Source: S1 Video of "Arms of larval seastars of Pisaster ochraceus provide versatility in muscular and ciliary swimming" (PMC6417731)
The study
The authors rear larvae of the sea star Pisaster ochraceus from fertilized eggs, feed them microalgae, and film brachiolaria-stage larvae to describe how they hold and move their arms while swimming. This stage has five pairs of larval arms (preoral, anterodorsal, postoral, posterodorsal and posterolateral, the last being the longest). The arms carry cilia and have muscles that can change their orientation.

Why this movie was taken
It shows one 84-day-old brachiolaria, untreated, with no stain or fluorescent marker, filmed by video camera on a compound microscope. The larva is in sea water on a depression slide, so it is confined in a small volume and nearby surfaces can affect its speed and the paths of particles. The slide was sometimes moved during filming, so not every shift in the field is the larva's own motion. Single panel, 640 by 480 pixels; many frames are repeats. No clock or scale bar is visible in the two frames supplied; frame interval and scale are not stated.

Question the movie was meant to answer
How does the larva hold or move its different arms, and how do its position and orientation change meanwhile?

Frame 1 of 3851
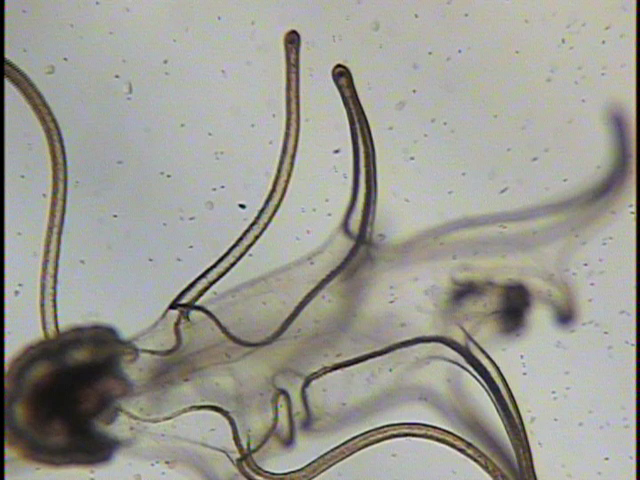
This brachiolaria swims and feeds with one system: a ciliated band looped around its transparent body and out along flexible arms. In sea star larvae generally, band cilia drive water past the body for propulsion and help capture algae, with local beat reversals reported during feeding. These arms have no skeletal rods; fluid-filled extensions of the body wall, they can be bent by muscles, so posture could alter drag, water flow and swimming direction. The movie asks which arms the larva holds or moves, and how its orientation changes meanwhile.

At 84 days the larva is well advanced. The dense, scalloped mass at its posterior end is probably the juvenile rudiment growing around the stomach, while the dark structures toward the anterior are probably the brachiolar attachment apparatus. The ciliated band shows as dark cords folding across the clear body and continuing into the arms.

Now the larva holds its arms widely spread: several are extended and smoothly curved, two rising from one side of the body, others sweeping away opposite. Blurred anterior arms lie at another depth, so the posture is three-dimensional and individual arm pairs cannot all be named confidently. One frame cannot show whether the curves are held actively or passively, or whether the larva is swimming.

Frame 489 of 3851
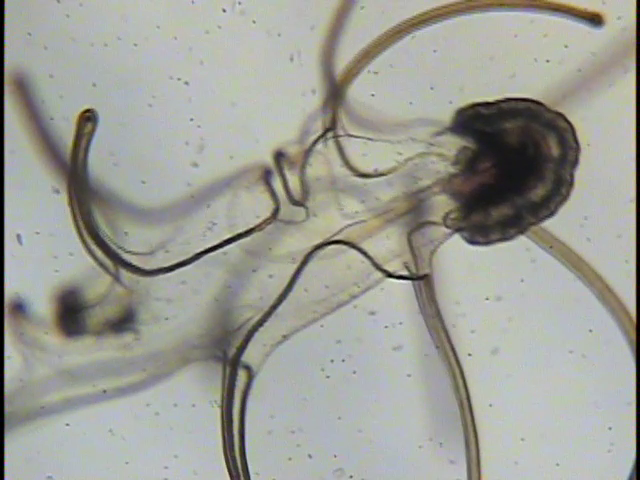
The larva turns by its own effort, but not steadily: its anterior end swings counterclockwise by roughly 190 degrees, slowly at first, then pausing and even slipping back a degree or two, and finally turning fast. The same face stays toward the viewer, with the folded ciliated band on the same side of the midline, so this is an in-plane turn rather than a roll. Sliding the slide could explain shifts across the field, but not easily this rotation. Unequal ciliary thrust between the two sides probably supplies the torque, though cilia are not resolved.

The long arm beside the rudiment, on the flank away from the folds, strokes back and forth. It first sweeps backward from its base, its tip still pointing forward, and leaves view. During the pause it reappears trailing and swings forward, base first with the outer shaft lagging; as the turn speeds up it sweeps backward again into a forward-bent hook. Drag can bend the flexible shaft, but this base-led reversal probably needs muscle. On the fold-bearing side, what is probably the same long arm goes from sweeping forward to arching back past the rudiment.

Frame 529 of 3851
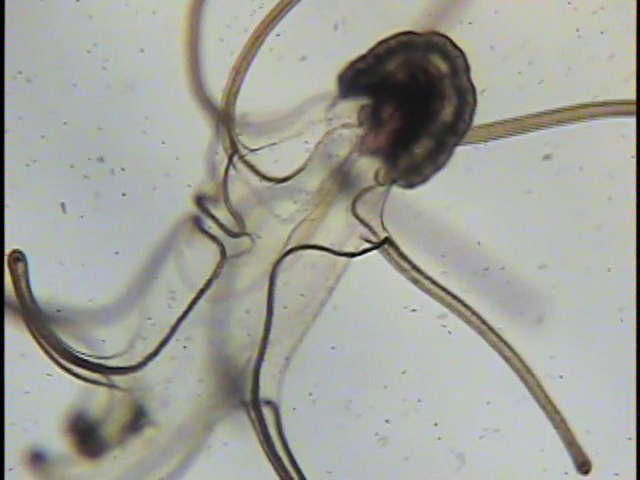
The larva keeps turning counterclockwise in the same plane, its anterior end swinging through roughly another 25 to 30 degrees, so the torque, probably from uneven ciliary thrust, persists. The ciliated-band folds keep their spacing and facing, which argues against a marked tilt or roll.

Most arms now ride with the body: the hooked anterior arm keeps its bend, and the sharply focused arm beside the rudiment keeps nearly the same angle to the trunk. The long arm emerging from behind the rudiment, probably a posterolateral arm, instead sweeps back toward the body's long axis and extends straighter, rotating about twice as far as the trunk. A blurred arm at another depth also swings backward.

Drag from the turn alone should make these arms lag, but they lead it, which favours muscular repositioning. Elastic recoil, the arms' own cilia, local currents or contact with the slide remain possible. Such selective movement could redistribute drag while the other arms hold their posture.

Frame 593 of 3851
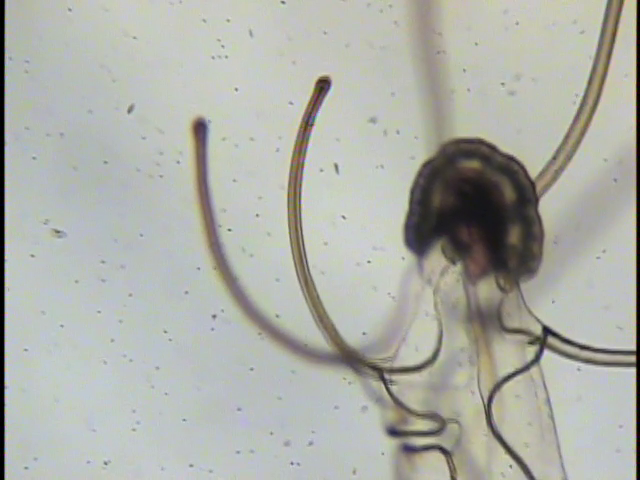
The larva combines forward swimming with a sustained turn. Its trunk rotates counterclockwise at a fairly even rate, by roughly another 40 to 45 degrees, while the ciliated-band folds keep their facing. Partway through, the body advances anterior-first past a nearly stationary fibre, so it has real forward thrust. The larger final jump accompanies a field shift and is probably slide movement.

The two long arms on the fold-bearing side keep their shape and ride with the trunk, arching back past the rudiment. On the opposite side, the blurred arm again rotates nearly twice as far as the trunk and swings backward. The sharply focused arm beside the rudiment reverses its gentle curve, and its visible outer part now bends posteriorly.

Muscles could hold one side while repositioning the other. The previous note leaned too far toward muscle, however: drag from forward swimming also pushes arms backward and could contribute to these changes.

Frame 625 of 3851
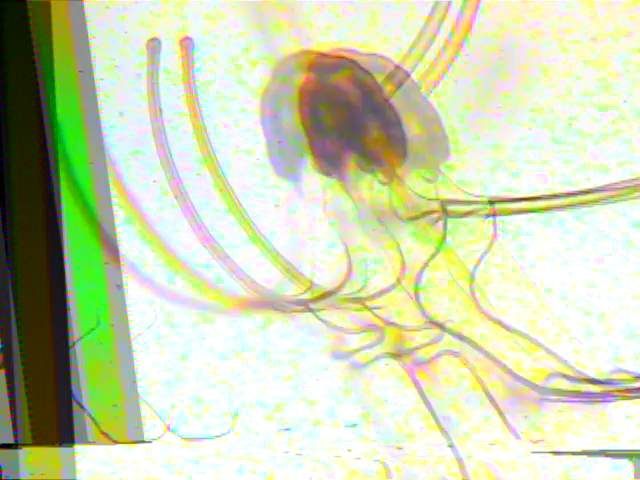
The larva continues its in-plane turn, its trunk rotating counterclockwise by roughly another 20 degrees while the ciliated-band folds keep their facing, so uneven ciliary thrust probably still supplies torque. Its shift across the field is largely shared by a thread-like fibre and is mostly slide movement. The doubled body and altered contrast in the final frame are video blending, not a second larva or a tissue change.

The two long arms on the fold-bearing side again ride with the trunk, their backward arch opening only slightly. The sharply focused arm opposite also turns with the body and keeps its posterior bend. The long arm emerging from behind the rudiment instead keeps nearly the same direction in space, so its angle to the trunk widens; it now lags the turn rather than leading it.

That lag is what water drag on a flexible arm would produce, though muscle could also spread it. The earlier lead therefore cannot be read as a steady muscular sweep.

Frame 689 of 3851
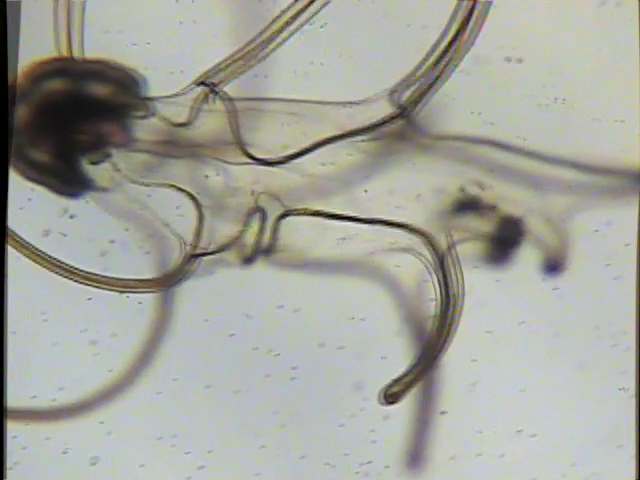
The larva now turns almost on the spot. From the first clear view after the field shift, its trunk rotates counterclockwise by roughly another 40 degrees, the rudiment and the brachiolar end swinging in opposite directions about mid-body with little net advance. That suggests forward thrust is weak or balanced while uneven ciliary thrust still supplies torque, although slide movement could hide some travel.

The long arms on the fold-bearing side keep their backward arch and broadly ride with the trunk. Opposite them, the more anterior arm also turns with the body and stays curved backward. Drag from this turn should bend it forward, so its posture is better explained by muscle tone or intrinsic shape. The arm beside the rudiment instead rotates only about half as far as the trunk and swings forward relative to it, as a compliant arm dragged by water would.

The dark anterior knobs, now beside a stubby, dark-tipped arm, strengthen their identification as the brachiolar attachment apparatus.

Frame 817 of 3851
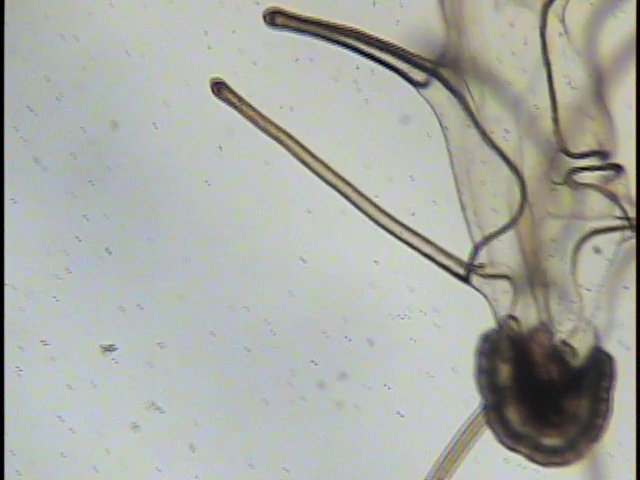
The larva keeps turning counterclockwise at a nearly even rate, its trunk swinging through roughly another 105 to 110 degrees, so the probable imbalance in ciliary thrust is sustained rather than a brief steering stroke. The ciliated-band folds remain on the same side and keep their facing. Field shifts from slide movement hide how far the larva travels.

The arms form a more consistent posture than before. The arm beside the rudiment, which had lagged, now keeps its angle to the trunk and projects nearly straight, as if held by muscle tone or stiffness strong enough to resist drag. The hooked anterior arm on the fold-bearing side also rides with the trunk for as long as it stays in view.

Two posterior arms lead the turn by roughly 25 degrees: the one behind the rudiment sweeps backward, while the arch on the fold-bearing side opens outward. Drag from rotation should make both lag, so muscle or elastic recoil is more likely, although local currents or contact with the slide could contribute.

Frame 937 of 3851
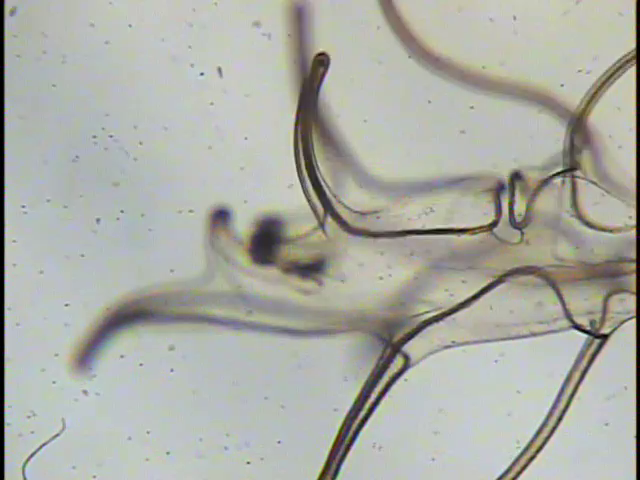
The larva keeps turning counterclockwise, its trunk swinging through roughly another 80 to 85 degrees at a fairly even rate. Against a nearly stationary fibre late in the interval, the body pivots near the base of the arm beside the rudiment, on the inner flank, and the trunk's middle advances slightly. Net forward thrust, stronger from the outer, fold-bearing side, would produce this tight arc, though cilia remain unresolved.

The long arm beside the rudiment changes most. Nearly straight at first, it bows during the turn: its base leads the trunk by about 10 degrees while its tip lags. Drag on a flexible shaft explains the lagging tip, and muscle at the base probably explains the lead, although forward swimming could also press the arm backward.

The other arms largely hold posture. The next arm forward rides with the trunk, and the blurred anterior arm keeps its tip bent into the turn, opposite to what rotational drag would do, which favours muscle tone or intrinsic shape.

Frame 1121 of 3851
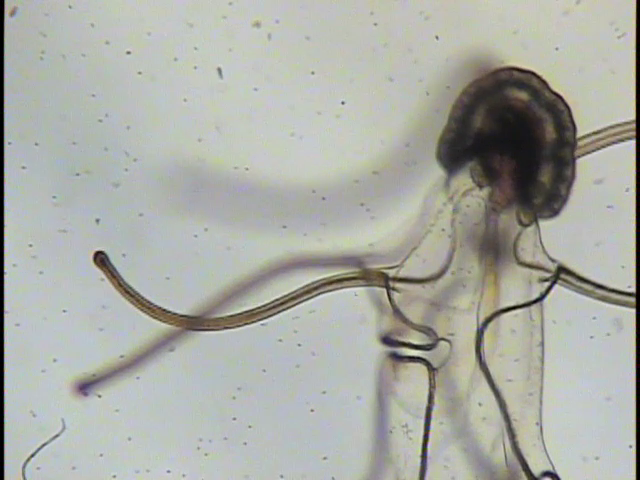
The larva keeps circling by its own thrust: its trunk turns counterclockwise by roughly another 85 to 90 degrees, slowing somewhat toward the end. The fibre stays fixed, so slide movement is not responsible. The body advances around a pivot near the base of the inner flank's long arm, which barely shifts, so probable stronger ciliary thrust from the outer, fold-bearing side still fits.

Arm posture changes selectively. The hooked anterior arms ride with the trunk until they leave view, whereas the sharp long arm behind the folds unrolls late from its backward arch and swings forward, rotating about twice as far as the trunk. Drag from turning or advancing should push it backward, so muscle or elastic recoil is the better explanation.

The arms emerging from behind the rudiment also lead the turn. Water set circulating in the confined drop could contribute, but the neighbouring blurred arm finally stops turning, so a uniform current cannot explain every arm, although the arms lie at different depths.

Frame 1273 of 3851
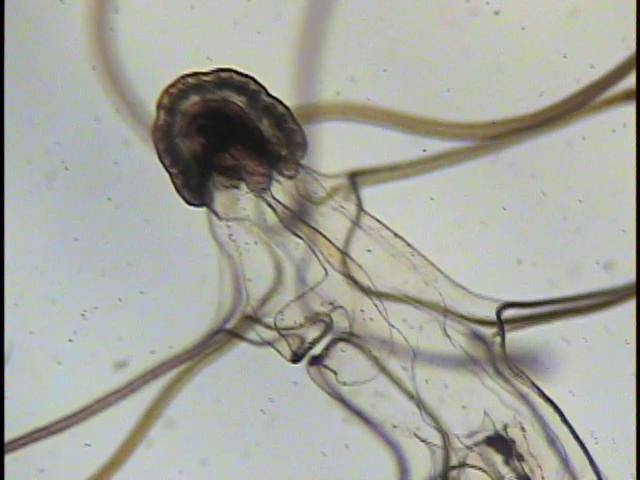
The larva keeps swimming forward while turning counterclockwise, its trunk swinging through roughly 45 to 50 degrees, slowest early on and then faster. Until late, it advances past a stationary fibre as the rudiment swings outward, so the motion is its own; the final shift is probably mostly slide movement. The rudiment's opening becomes more symmetrical while the fold-bearing flank changes outline and focus. Ciliary thrust has therefore probably added a slight roll to the in-plane turn.

Both rear arms stroke. The blurred one on the fold-bearing side sweeps backward base first, its tip still pointing forward so that it hooks, then trails behind the rudiment. The inner one also sweeps backward, then spreads outward from its base, against the turn, its outer part bending behind; by then the other is spreading on its own side. Drag alone poorly explains these base-first reversals, so muscle probably moves the bases, though roll could exaggerate the change. Beside the folds, the formerly sharp arm swings forward ahead of the trunk, while its neighbour keeps nearly the same direction in space and trails, as drag would produce.

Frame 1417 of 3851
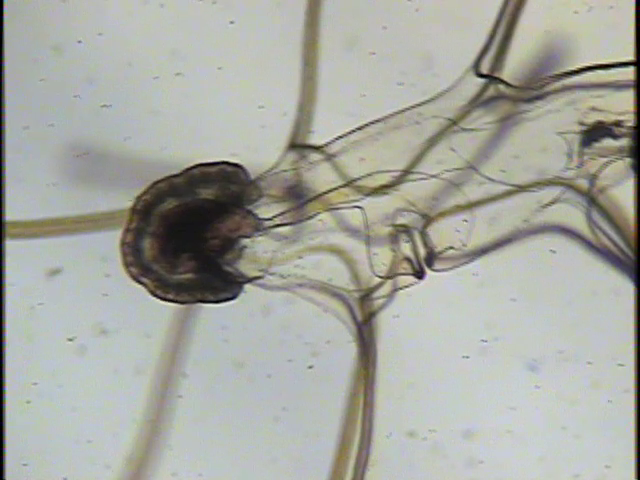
The larva keeps turning counterclockwise by roughly another 60 degrees, at a fairly even rate, so the probable excess ciliary thrust on the outer, fold-bearing side persists. The rudiment's two lobes become still more symmetrical around its opening, consistent with a slight continuing roll. Without a clear fixed reference, field shifts leave net travel uncertain.

The two rearmost arms, probably the posterolateral pair, move most. Early on, the inner one sweeps rapidly from its spread position, reversing the outward movement noted before, and ends trailing behind the rudiment. At about the same time, the blurred outer one swings from trailing to spread. Both lead the turn, which rotational drag cannot explain. Coordinated muscle or elastic recoil is likely, though roll or local circulation could contribute.

Meanwhile, the inner flank's more anterior arm and the darker long arm beside the folds nearly ride with the trunk; the latter's paler neighbour apparently lags, as drag would produce. Posture control therefore seems strongest in the rear arms here.

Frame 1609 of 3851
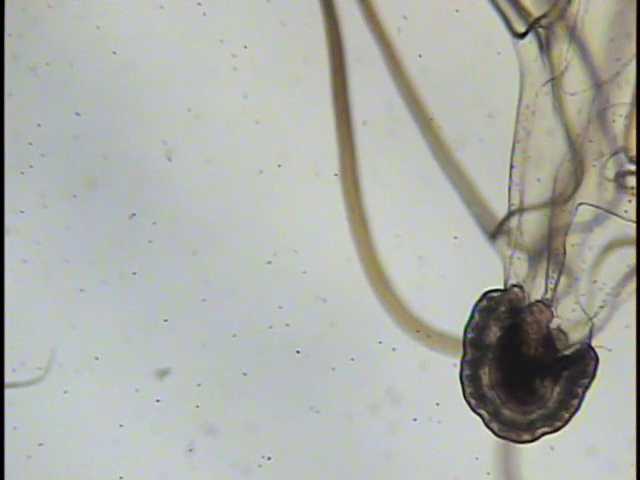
The larva keeps turning counterclockwise by roughly another 65 degrees, but the turn slows gradually by about a quarter, so the probable thrust imbalance persists against growing resistance or weaker drive. The rudiment's lobes become unequal again, suggesting a slight roll back; field shifts hide net travel.

The long arm behind the rudiment on the inner flank strokes forward while in plain view. It first trails straight; then its base swings forward while the outer shaft bows and lags, and finally most of the arm lies forward alongside the trunk. The base moves clockwise in space, against the turn. Rotational drag can slow an arm but not reverse it, so muscle at the base probably drives this stroke, with drag bending the outer shaft.

The opposite rear arm roughly follows the trunk, so the pair need not move together. The arms beside the folds swing forward ahead of the turn, perhaps also by muscle, whereas the inner flank's more anterior arm rotates only half as far as the trunk, as passive drag would produce.

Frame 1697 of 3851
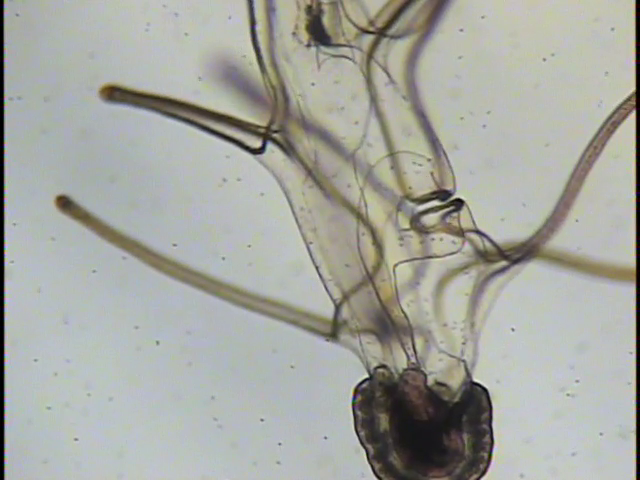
The larva reverses the arm stroke it has just made. The long arm behind the rudiment on the inner flank swings backward from its base, turning roughly 55 degrees while the trunk turns only about 12. Its tip lags, so the shaft bows into a deep U before trailing behind the rudiment and leaving view. Rotational drag should hold the arm back, so muscle or elastic recoil after the forward stroke probably drives the base, with drag bending the flexible outer shaft. Roll or local flow could exaggerate the sweep.

The blurred opposite rear arm drifts slightly the other way while in view, again suggesting separate control. The next arm forward leads the trunk by only about 10 degrees at its base, its outer part trailing.

The trunk turns counterclockwise by 25 to 30 degrees in all, at first about mid-body and slightly faster than late in the forward stroke. One arm's sweep may therefore alter turning a little, but the difference is small. The later jump is mostly slide movement. The rudiment's lobes become nearly symmetrical again, suggesting another slight roll.

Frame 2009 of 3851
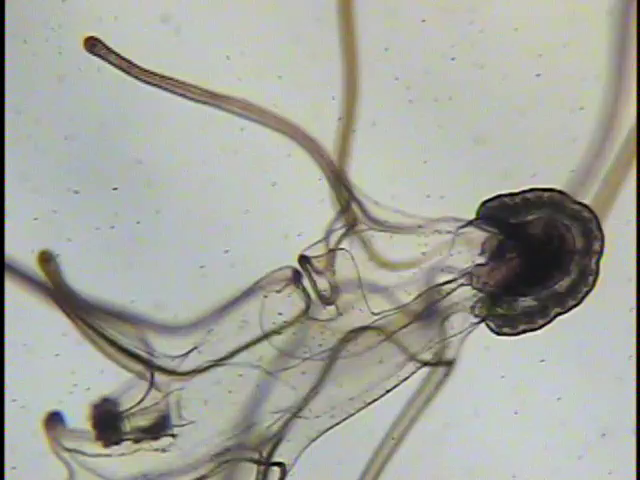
The larva keeps turning counterclockwise, its trunk swinging through roughly another 95 degrees at a fairly even rate with the folded band on the same side. The probable excess ciliary thrust on that side therefore persists; without a fixed reference, net travel is uncertain.

The inner rear arm makes the strongest movement. Once the rudiment returns to view, the two rear arms are spread to either side of it; the inner one then sweeps backward and across to trail near its partner, rotating several times as far as the trunk. Rotational drag cannot produce such a lead, so muscle or elastic recoil is likely, though the arm's depth exaggerates or hides part of the path.

Beside the folds, the sharp arm swings about 20 degrees forward of the trunk, then pauses while the trunk catches up. Its paler neighbour first bows with its tip lagging, as drag would cause, then straightens. The hooked anterior arm and, while fully visible, the inner flank's arms largely hold posture.

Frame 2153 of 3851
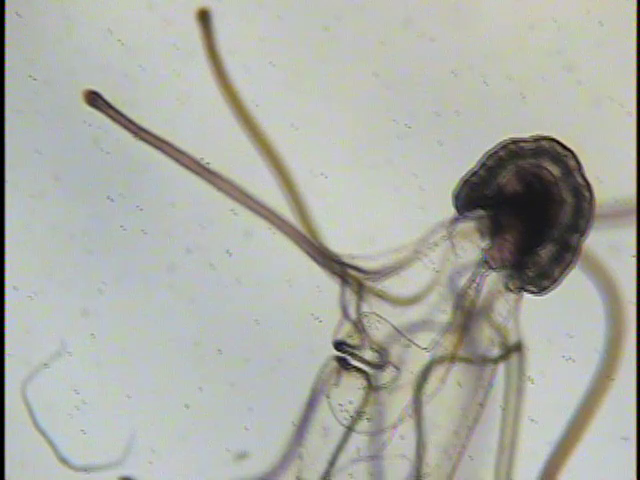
The larva keeps swimming forward while its trunk turns counterclockwise by roughly another 35 degrees. A nearly stationary fibre, once it enters view, shows the body advancing anterior-first, so probable excess ciliary thrust on the fold-bearing side still explains the arc.

The inner rear arm appears to repeat its forward stroke. It first trails behind the rudiment, is partly lost at the field edge, then emerges on the inner flank and swings forward alongside the trunk, bowing outward by the end. This large sweep against the turn exceeds what rotational drag could produce, so muscle is likely. A blurred arm, probably its partner, reappears displaced the same way, which would suggest joint movement, but its path is hidden.

Beside the folds, the sharp arm straightens and nearly keeps its direction in space, while its paler neighbour lags only slightly, closing the gap between them. Drag and elastic straightening could suffice here. The hooked anterior arms ride with the trunk until they leave view.

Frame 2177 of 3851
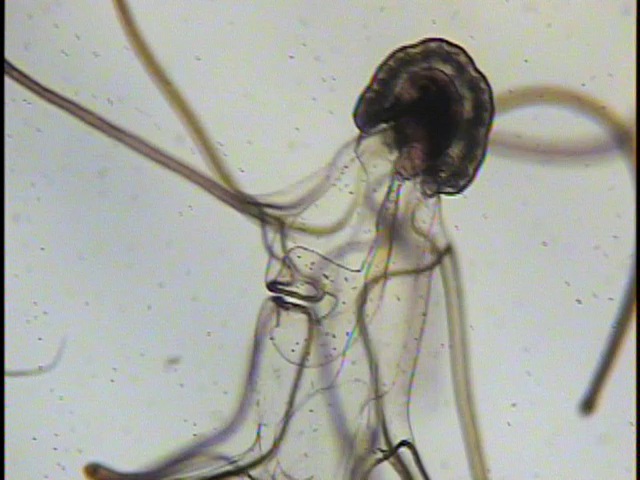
The larva again reverses the inner rear arm's forward stroke. The arm starts arching forward along the inner flank; its base then swings backward behind the rudiment by roughly 60 degrees while the trunk turns counterclockwise only about 12. Its outer shaft barely rotates, so the arm bends into a deep hook with its tip still pointing forward. Muscle or elastic recoil after the forward stroke probably drives the base, while drag holds back the flexible shaft. The trunk now turns more than twice as fast as it did early in that forward stroke, so arm position and turning may be linked.

The blurred arm, probably its partner, does not follow: its visible base shifts slightly the opposite way, and the two now overlap. This weakens the previous note's hint of joint movement, though roll could affect their apparent paths.

Relative to the fibre, the trunk pivots near the base of the inner flank's anterior arm as the fold-bearing side advances, so stronger ciliary thrust there still fits. The two long arms beside the folds lag the turn, as drag would produce; the inner flank's arm broadly rides with it.

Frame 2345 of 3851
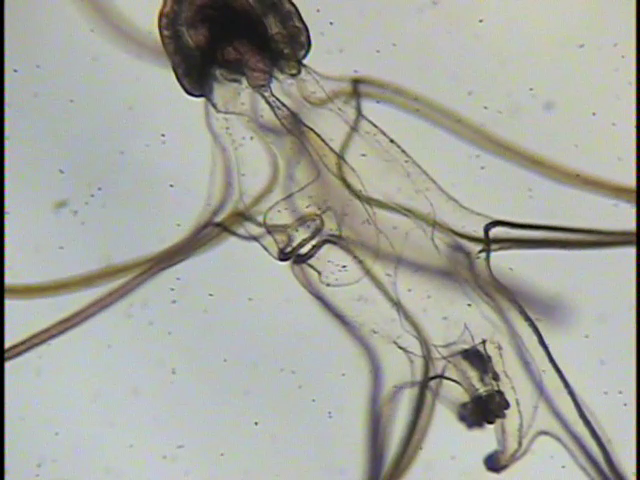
The larva keeps swimming forward through its counterclockwise arc, its trunk turning steadily by roughly another 45 to 50 degrees. Late on, debris stays fixed while the whole body advances anterior-first, so this travel is its own; the probable excess ciliary thrust on the fold-bearing side persists. The folds keep facing the viewer, though the rudiment's lobes become more symmetrical, hinting at slight roll.

The inner rear arm completes its backward stroke early. The hook rises from the inner flank into a loop behind the rudiment, and the base then trails toward the rear before leaving view. The blurred arm it had overlapped stays stretched across the inner flank longer, so the two do not retract together. A blurred rear arm, probably this partner, finally emerges on the fold-bearing side by a hidden path.

Beside the folds, the paler long arm swings forward early, leading the trunk by about 20 degrees, then rides with it; its darker neighbour leads less. Elastic recoil may suffice, although muscle could help them move forward against swimming drag. The inner flank's long arm opens outward by about 10 degrees, while the next arm forward rides with the trunk, arguing against one uniform current.

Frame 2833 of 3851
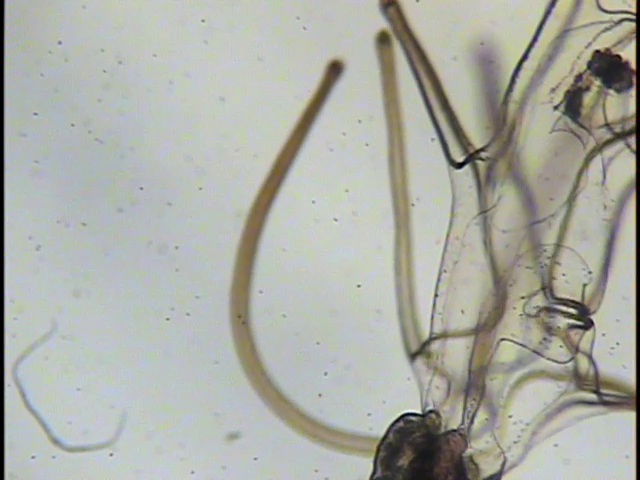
The larva keeps turning counterclockwise by roughly another 120 to 125 degrees, slowing midway and then quickening. While debris stays fixed early on, the body first edges forward, then pivots about its own trunk; a fibre visible at the end again shows no clear advance. Sideways torque, probably from stronger cilia on the fold-bearing flank, therefore outlasts net forward travel.

The rear arms are the most mobile, and they stroke out of step. One sweeps backward on the inner flank to trail. The other, at first spread on the fold-bearing side, crosses behind the rudiment base first, its tip trailing, as the turn slows. An arm in sharp focus, probably the same one, then appears forward on the inner flank and sweeps back into a deep hook. Meanwhile the trailing arm swings forward from its base until it lies along the inner flank, and finally begins its own hooked return as turning quickens. Muscle at the base with a dragged shaft still fits.

Beside the folds, the two long arms first lead the turn together, then cross as one lags, so they can act separately. The inner flank's more anterior arms ride with the trunk throughout.

